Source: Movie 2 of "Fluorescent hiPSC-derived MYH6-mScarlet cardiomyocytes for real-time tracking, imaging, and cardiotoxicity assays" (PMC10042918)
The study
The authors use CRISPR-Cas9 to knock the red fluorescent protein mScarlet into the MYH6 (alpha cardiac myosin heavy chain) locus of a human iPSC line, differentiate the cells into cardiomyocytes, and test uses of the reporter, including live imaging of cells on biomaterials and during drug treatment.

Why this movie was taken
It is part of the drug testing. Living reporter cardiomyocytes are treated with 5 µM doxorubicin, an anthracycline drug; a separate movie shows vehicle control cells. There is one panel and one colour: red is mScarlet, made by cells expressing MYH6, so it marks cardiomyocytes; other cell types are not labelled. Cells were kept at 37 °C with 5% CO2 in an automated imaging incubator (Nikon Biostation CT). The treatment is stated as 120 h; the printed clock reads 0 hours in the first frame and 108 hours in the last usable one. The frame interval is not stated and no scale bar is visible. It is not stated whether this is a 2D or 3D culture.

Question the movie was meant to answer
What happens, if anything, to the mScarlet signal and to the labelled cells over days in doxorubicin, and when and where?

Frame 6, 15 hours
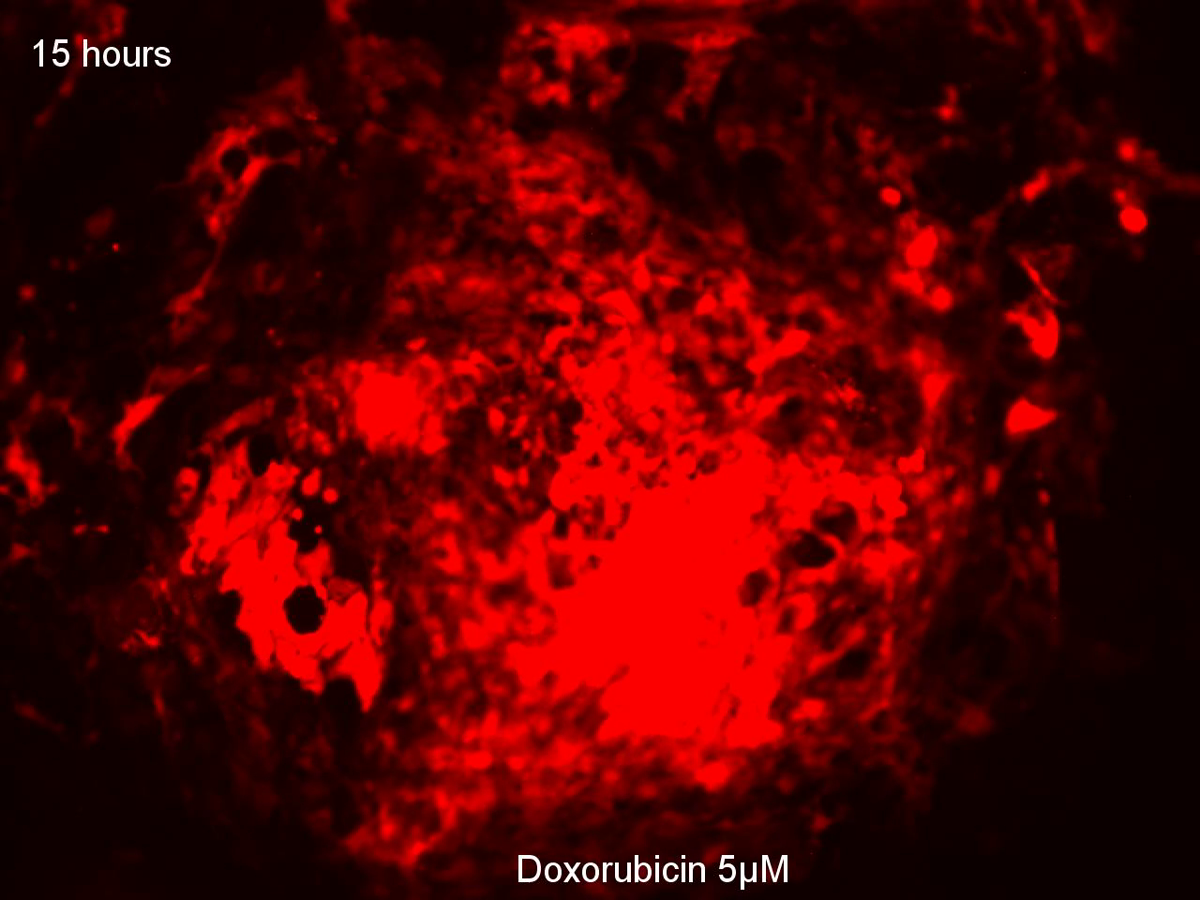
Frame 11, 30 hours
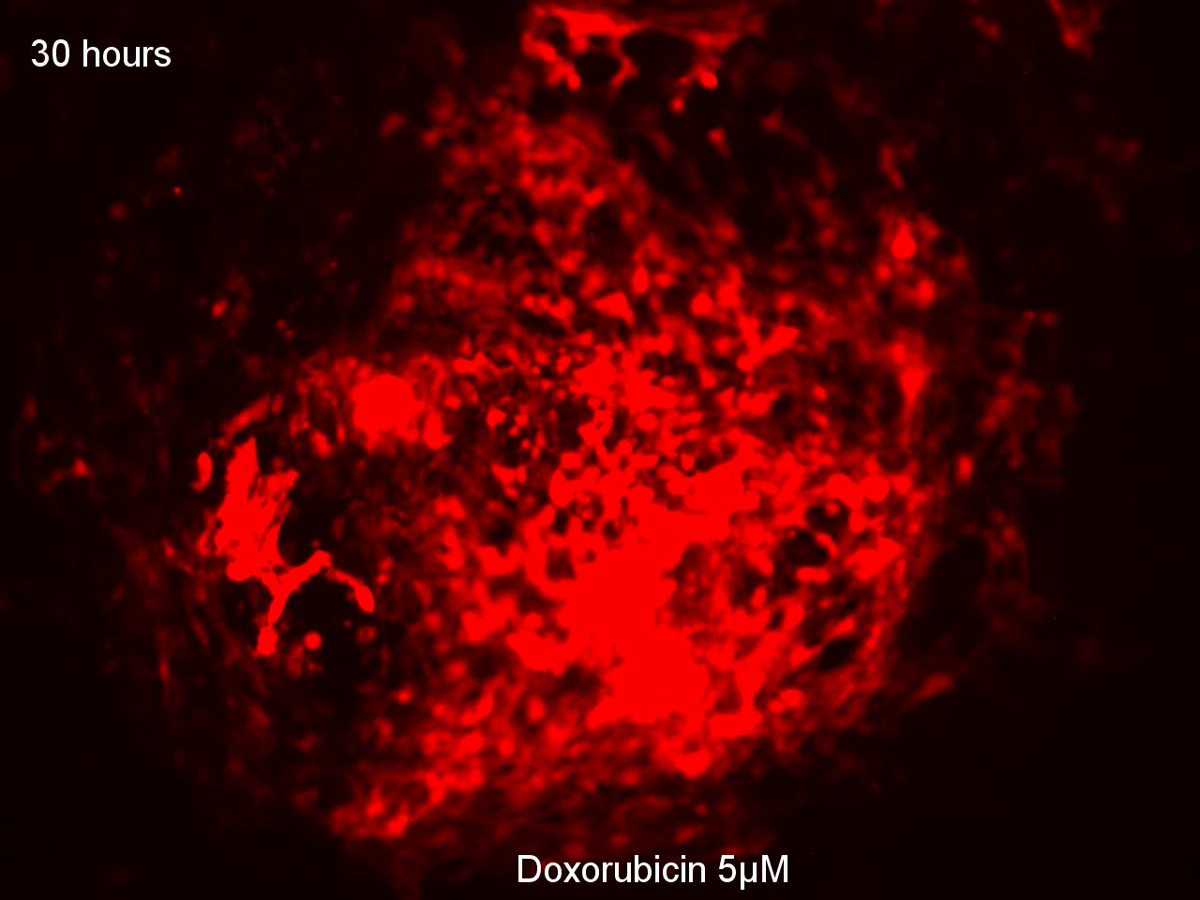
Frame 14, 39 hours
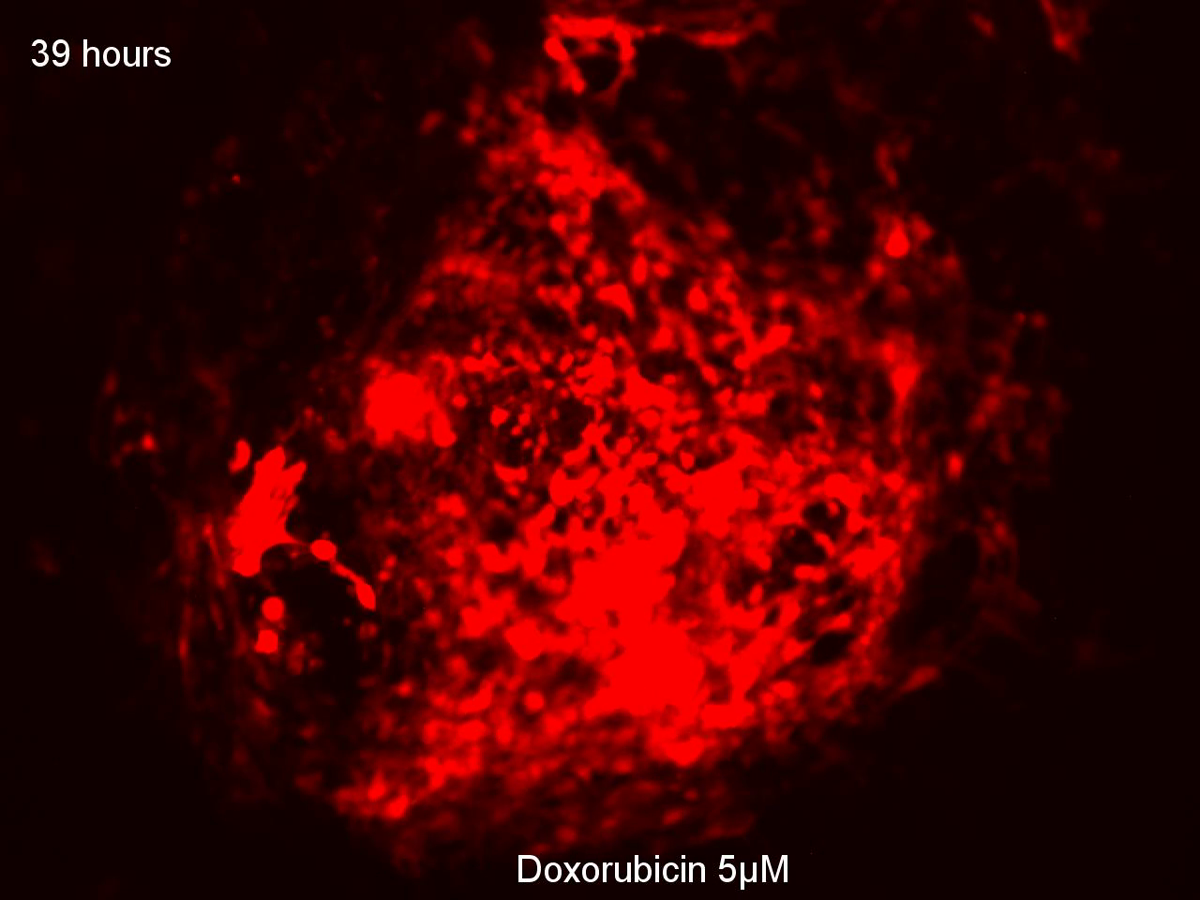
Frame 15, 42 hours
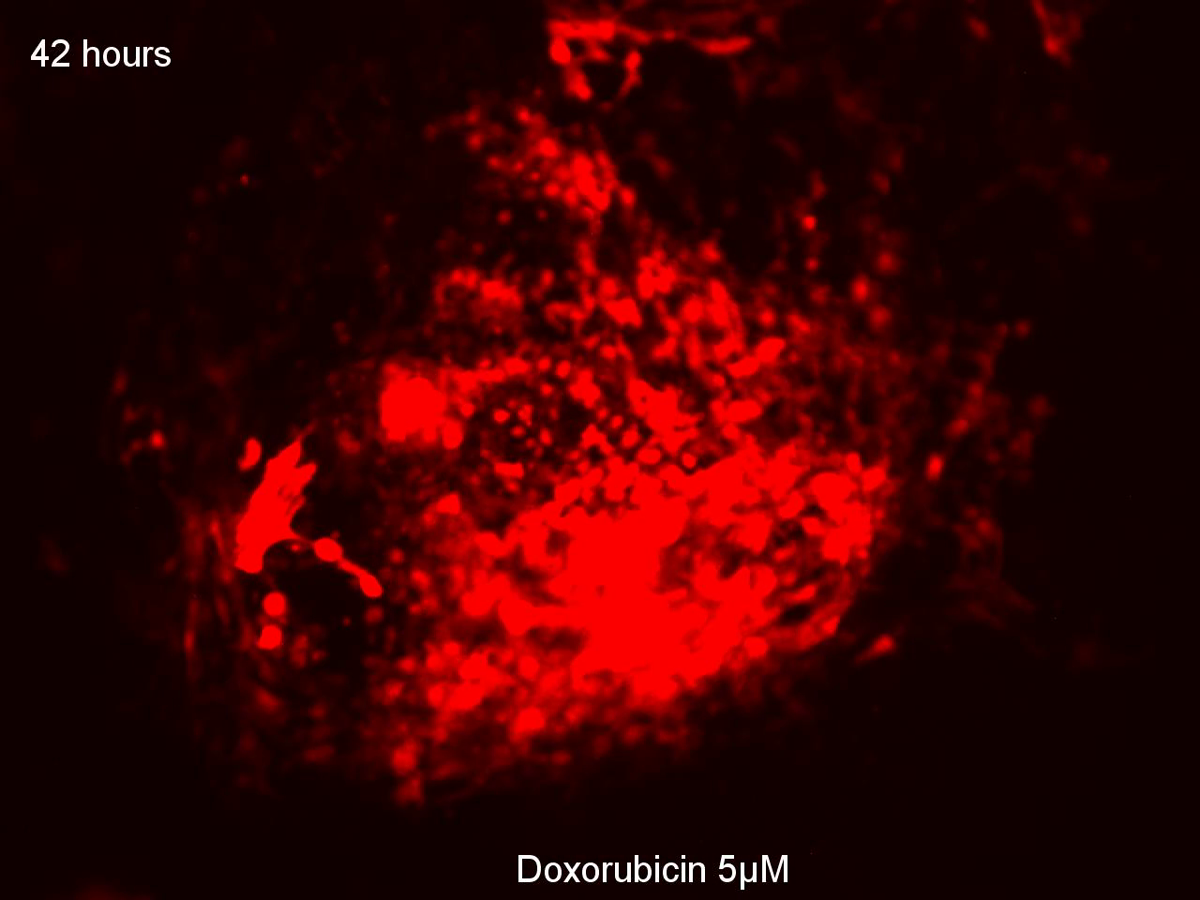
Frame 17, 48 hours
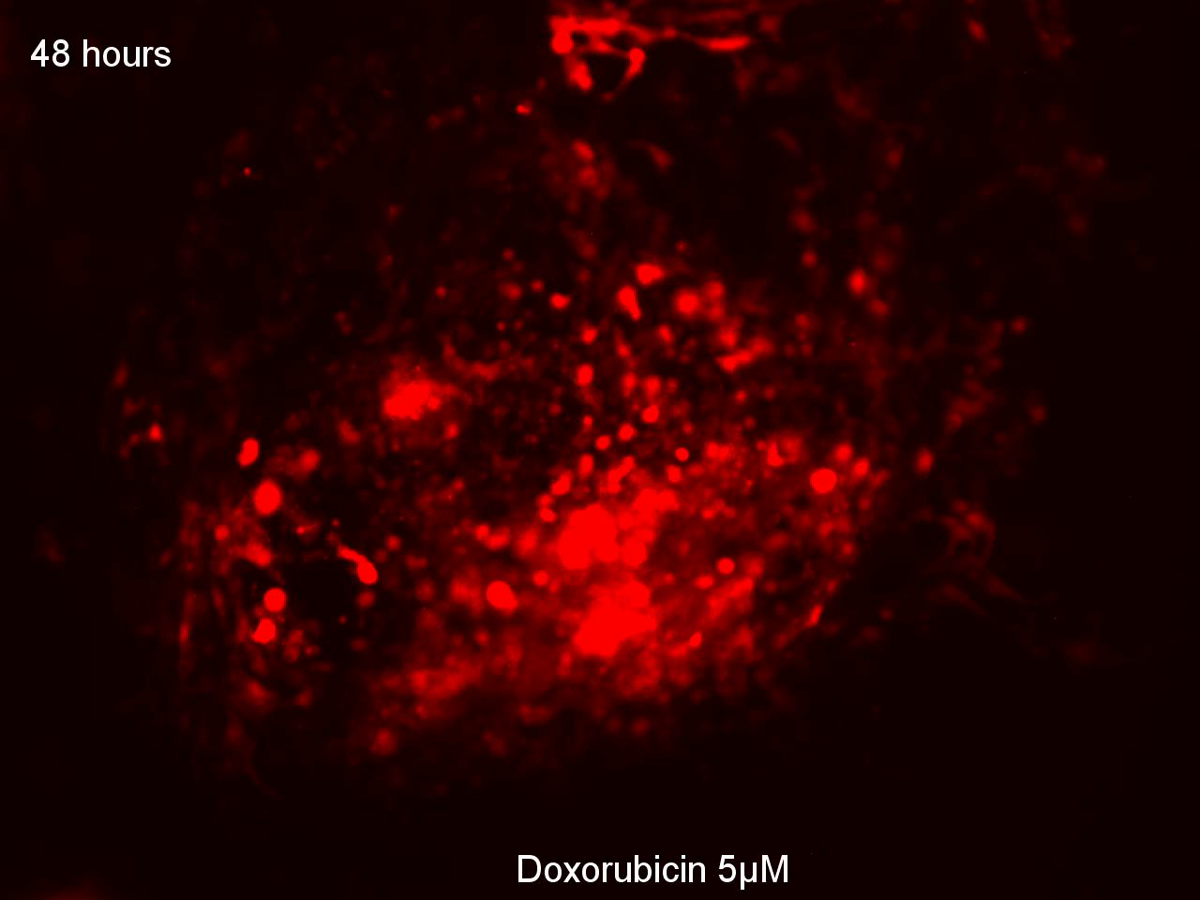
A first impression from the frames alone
Nearly all-or-none reporter loss in single cells, spread over about four days at one constant dose. Seen: many separate bright bodies keep strong mScarlet, then disappear within one or a few 3-hour intervals. Losses start at 12-15 hours, and the last paired bodies at the upper border go between 105 and 108 hours. Known: a stable fluorescent protein should fade slowly if only its gene is switched off. Inference: each cell probably crosses its own death or detachment threshold, so falling brightness of the whole culture mostly counts cells lost and says little about MYH6 output per cell. That matters for reading this reporter in toxicity assays. The wide spread of times in similarly isolated cells is not explained by dose alone.

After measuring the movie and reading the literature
Drug-poisoned heart cells go dark one by one
Under one constant dose of doxorubicin, 20 hand-checked red-labelled human heart cell bodies each stayed bright and then lost 61-98% of their measured signal between two frames three hours apart, at times from 12 to 108 hours; cell death is the likely reason, but no test for death was made.

The cause was not tested: there is no death dye, no unsaturated data and no focal stack. What follows separates what is seen from what is inferred.

Human heart-muscle cells with a red reporter sit in 5 uM doxorubicin for five days. The first reader saw single bodies lose their signal almost all at once, at very different times.

Seen. In 20 of 20 hand-picked isolated bodies, 61-98% of measured flux goes between two adjacent 3-hour frames, with last bright times from 12 to 105 hours. They were picked for clarity, so this is not a rate. Automatic tracking scored 126 of 182 bodies lost, 68 of the 126 in one frame and 116 within three, against 4 of 132 in vehicle; an uncounted part of the 126 are cells that moved. Bodies near the display ceiling step too: 670, 672, 684, 694, then 86.

Against a pure step: 6 of the 20 had begun to dim by 14-35% before it, two other bodies ramp down slowly, and 58 of 126 took more than one frame. Losses are not evenly spread either: 45% of the total fall comes at 39-48 hours, when the central sheet retracts and collapses together. An edge-first order appears in one subset and not in two others.

Inferred. Several bodies leave a dim, speckled residue. In the second doxorubicin movie a round body becomes a halo with granules and then a fixed cluster. That fits membrane rupture with leakage, at about 60%. Detachment is the main rival, at about 30%. Two findings count against rupture as a full account: the two bodies traced in that movie keep 52-55% of measured flux and fall over two or three real frames, and the authors say most reporter is fused to myosin, which should not leak easily.

The first reader's wider claim holds in part. For isolated bodies, lost signal plausibly counts lost cells. A threshold for each cell is untested, and nothing can be said about MYH6 output or the saturated centre. The step may also come after death: Fig. 7A shows about 6% ATP and about 34% fluorescence at this dose.

The paper already treats fluorescence loss as cytotoxicity, without single-cell traces in what I read. The nearest paper I opened, PMC6100089, names leakage after membrane perforation as the main reason for reporter loss; variable death times at one dose are also known. What is left is the timing in this line: an ordinary case of a known kind.

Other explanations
1. Detachment or washing off as the main cause, about 30%; a contributor in any case. For: one site goes almost empty (0.02), debris and a large clump move through the field. Against: residue in place at several sites. Not separable in this movie without a dye.
2. Gradual reporter switch-off as the cause of the steps, below 5%. For: 2 ramps, early decline in 6 of 20, and slow fading of the central residue after 60 h (97 to 73). Against: the size of the adjacent-frame drop in 20 of 20.
3. Focus or drift, below 3%. Softening from frame 1 to 2 and shifts up to about 8 px, but neighbours stay sharp and losses are permanent. No focal stack exists.
4. Saturation as the whole account, below 3%. It hides slow dimming in the brightest bodies, but near-ceiling bodies still step.
5. Bleaching, below 2%. Vehicle mean 53 to 56 over 120 h; equal exposure is assumed.
6. Tracking failure: accounts for an uncounted part of the 126, not the 20 checked.
7. Position sets the time: edge earlier in bodies present from the first 6 frames (rho -0.49, n=50, p=0.0003), but opposite in late bodies (rho +0.34, n=28, p=0.08) and absent in the checked 20 (rho -0.27, p=0.24). Not established.

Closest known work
Nearest: PMC6100089 (opened). GFP viability assay in A549 cells: GFP is lost at the end of death mainly by leakage and degradation after the membrane is perforated, and differs little between live and apoptotic cells. Same principle and the same caution about reading reporter brightness; differs in cell type, drugs and lack of days-long single-cell tracking in the passages read. Left as new: only the per-body timing under doxorubicin in this cardiac line.
PMC8720079 (opened): secondary necrosis with near-complete dextran efflux in strongly dye-positive cells. Same proposed end event; other cell, trigger and tracer.
PMC4461398 (opened): death threshold and variable death times under one dose (cites 40 min to 8-12 h). Same idea; other agent, hours not days.
PMC6224347 (opened): search words found no passage, so not used as evidence.
PMC7956936, PMC10656302 (not opened; openings seen): anthracycline effects in hiPSC-cardiomyocytes by impedance and viability assays. My 8 searches were limited and recent or closed papers could be missed.

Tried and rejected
First tracker lost many bodies in dense tissue; replaced by contrast tracking plus a montage. Block half-loss map showed a shared 39-48 h collapse and is not single-cell evidence. Neighbours losing signal together: 15 h against a 30 h null (p=0.006), but p=0.18 in bodies present from the start (0.03 with frames 15-17 included) and p=0.99 in late bodies, so dropped. Edge-first order: dropped as general, see rivals. Starting contrast against loss time: rho 0.02, p=0.86, clipped contrast. Integrated output of cells in Movie 4: not interpretable; contraction raises saturation, though one isolated survivor with little saturation dims slowly, about 925 to 752 over 24-bit-free late frames 24-62.

